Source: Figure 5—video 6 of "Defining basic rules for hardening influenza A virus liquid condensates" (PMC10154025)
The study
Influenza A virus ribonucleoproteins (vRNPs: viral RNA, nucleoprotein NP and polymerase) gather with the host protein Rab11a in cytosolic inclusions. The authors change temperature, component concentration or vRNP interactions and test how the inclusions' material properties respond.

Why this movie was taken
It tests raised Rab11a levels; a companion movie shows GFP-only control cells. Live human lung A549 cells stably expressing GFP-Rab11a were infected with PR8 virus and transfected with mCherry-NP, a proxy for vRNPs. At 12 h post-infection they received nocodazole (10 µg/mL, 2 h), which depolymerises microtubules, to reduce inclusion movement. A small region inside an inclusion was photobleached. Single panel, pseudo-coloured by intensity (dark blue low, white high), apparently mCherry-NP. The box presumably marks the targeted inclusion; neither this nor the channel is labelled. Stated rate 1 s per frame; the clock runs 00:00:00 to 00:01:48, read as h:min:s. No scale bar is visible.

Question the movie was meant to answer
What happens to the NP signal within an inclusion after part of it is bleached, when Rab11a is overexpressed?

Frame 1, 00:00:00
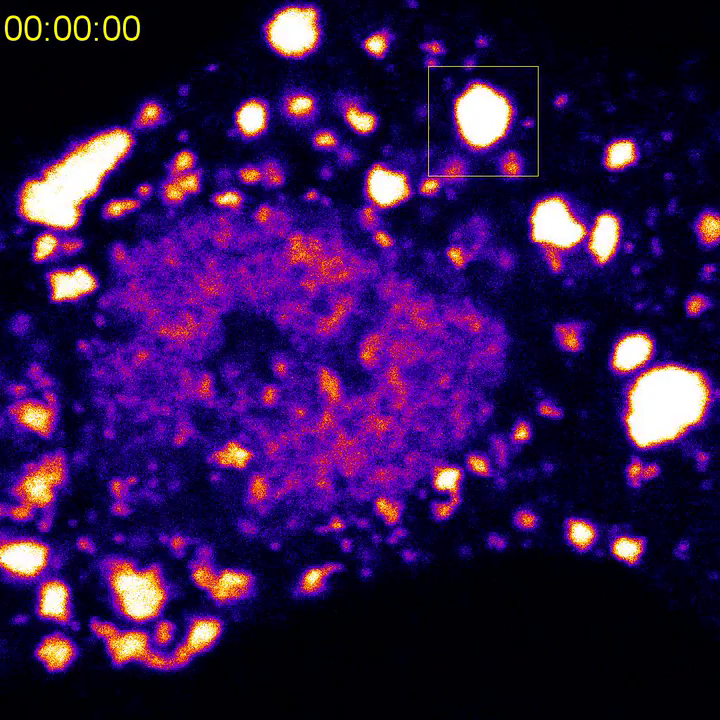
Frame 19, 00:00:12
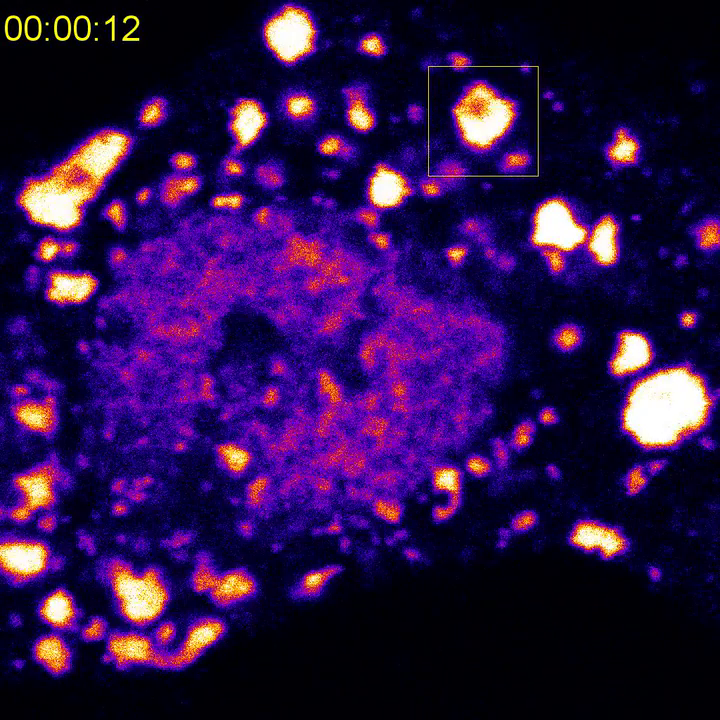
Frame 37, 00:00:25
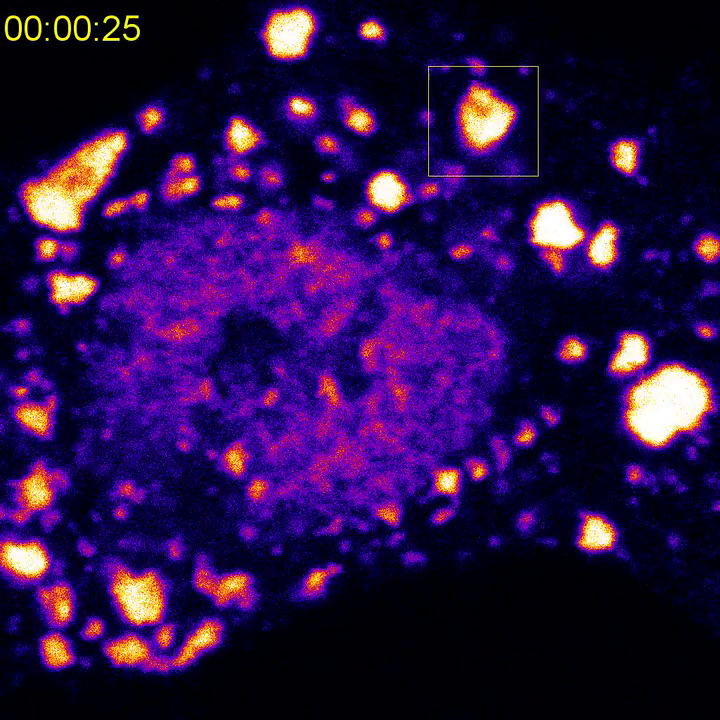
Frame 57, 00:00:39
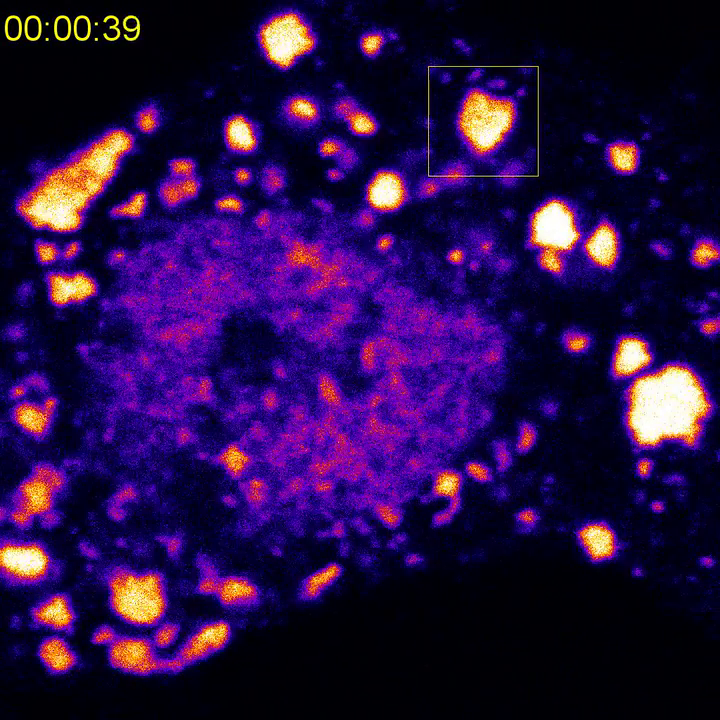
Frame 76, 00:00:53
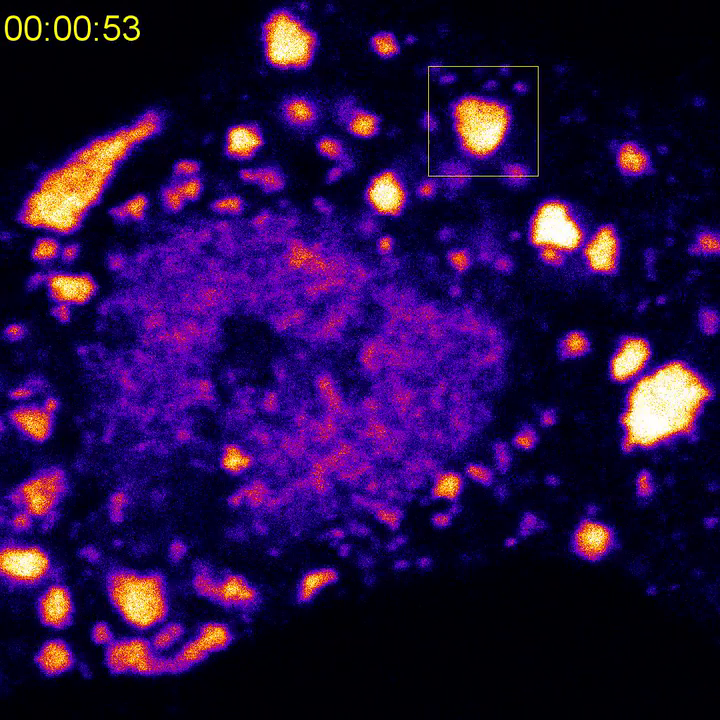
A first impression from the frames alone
Two inclusions in one cell relax at very different speeds: one pair compacts in seconds, one cone stays drawn out for about a minute. Frames: the lower-edge pair goes from a necked doublet (8 s) to one compact body by about 14 s. The long inclusion takes in a small punctum at its narrow end at about 51-57 s and then stays a tapered, slightly bent cone to 108 s. It gains a second tapered prong at about 98-108 s and its ends do not round up. Known: a simple liquid with one viscosity and surface tension relaxes in a time that scales with its length. Inference: the long body is a few times longer, yet its taper has not relaxed in about ten times the time, so size alone may not explain the difference. It may be scaffolded by membrane, ER or cortical actin, be under constant pull, or be a more viscous, older inclusion. If so, inclusions in one cell would not share one material state.

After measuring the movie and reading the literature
One long viral inclusion stays stretched
In one flu-infected cell, one small pair of viral droplets merged and became compact in about nine seconds while one long tapered droplet stayed stretched for all 108 s; a bleached spot in the long one refilled quickly at first but incompletely, so whether its shape is held from outside or by stiffer contents is not settled.

A simple liquid droplet pulls itself round in a time that grows with its size. The first reader saw one pair of influenza inclusions do so quickly and one long inclusion fail to.

Both are in the pixels, as one example each in one cell. The pair joins at 5.3 s and its aspect ratio falls from about 2.7 to 1.3 by 13.9 s, then keeps fluctuating. The long body starts at 2.5, dips to 2.3, peaks at 3.45 after a punctum joins its tip at about 51 s and ends at 3.0; a second punctum makes the late prong. Its axis barely turns. Size predicts 11-20 s for rounding, inferred from a single pair; it has not rounded by 108 s. Fading and duplicate frames do not explain this.

Whether the two differ in material is not settled. The deciding tests, 3D imaging with ER, membrane and actin, and their disruption, cannot be done here. The movie does hold a partial test: the long body was also bleached, outside the drawn box, at the same moment. Its spot begins to refill with a half-time of about 8 s, against 14-17 s in the boxed compact body. That speaks against uniformly stiff contents. But the recovery plateau is lower (176 against 244), the hole stalls from about 16 to 43 s, and the axis profile is near level only at about 53 s and uneven later. Part of the contents may be slow, or the body may be several joined parts. My preferred reading, an outline held by membrane or by confinement at the cell margin, is therefore an inference at about 45%.

In this cell, 1 of 28 tracked bodies has median aspect ratio above 2.5; 7 of 28 are moderately elongated or more with a steady axis, some possibly touching clusters. In 0 of 5 other movies did a comparable long body persist, but only the GFP control was a fair test, and there one elongated body split and rounded within about 30 s.

The source paper reports fusion, fission and internal rearrangement. Fig 5C appears to show the boxed inclusion and another non-round one, not the long body. Fig 6, the figure supplements and the checklist were not read. The nearest opened paper already describes easily deformed, ER-linked inclusions (PMC6456594). What is left is one persistent shape under nocodazole with a bleach test inside it: a modest lead.

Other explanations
1. Stiffer, older or network-like contents (the first reader's different material state), about 22%. For: no rounding; lower recovery plateau, hole stalled at 16-43 s. Against: early refilling is no slower than in the boxed body (8 against 14-17 s), and puncta do merge with it.

2. Elongation maintained by pulling or by repeated end fusions, about 15%. For: fusions at 51 s and 96-100 s; AR rises from 2.29 to 2.83 before the tip fusion. Against: it was already long for 50 s with no fusion seen in the frames viewed.

3. Projection: a flattened or tilted body, or several touching inclusions, about 15%. For: single plane, brighter base, uneven profile; the slow levelling could be poor exchange between touching parts. Against: the hole is partly refilled, and AR jumps coincide with visible fusions. Flattening overlaps with confinement.

4. Size alone, about 3%: predicted 11-20 s, though this rests on one pair.

Threshold or display fading as the cause: rejected, since fixed and corrected thresholds agree and fading would shrink the mask.

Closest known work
Nearest opened: PMC6456594 (Alenquer 2019, passages): inclusions deform easily, fuse, divide, form near ER exit sites and may move on the ER; nocodazole reduces fusion and fission, latrunculin A does not. Same: deformable inclusions linked to ER. Left as new: one long outline kept for 108 s under nocodazole, with a bleach test inside that same body.

PMC10154025 (source, opened in passages): same movie and, in Fig 5C, a non-round bleached inclusion. Left as new: shape persistence compared between inclusions of one cell, in the parts read.

PMC10695400 (Vale-Costa 2023, passages): ATG9A depletion gives tubular inclusions that nocodazole rounds; ER proposed to support inclusion dynamics. Differs: here a long body persists despite nocodazole.

Not opened, abstract listings only: PMC10088059 (ER contacts and fusion/fission of membraneless organelles) and PMC8315427 (condensates on membranes).

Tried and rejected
- First seed-point tracking failed for several bodies; replaced by the overlap-linked census.
- Registration tracking of bleach spots crashed; replaced by a fixed spot (long body) and centroid following (box). The two methods differ, which weakens the comparison.
- First crops cut the pair off; corrected in a check.
- Segmentation of Fig 6 videos 9 and 10 mostly failed and picked up the scale bar; not used as evidence of absence.
- My first report said the long body's contents were no less mobile and level by 53 s. Withdrawn: the plateau is lower and levelling is slow and uneven.
- Fading, threshold and duplicate frames as the cause: rejected.

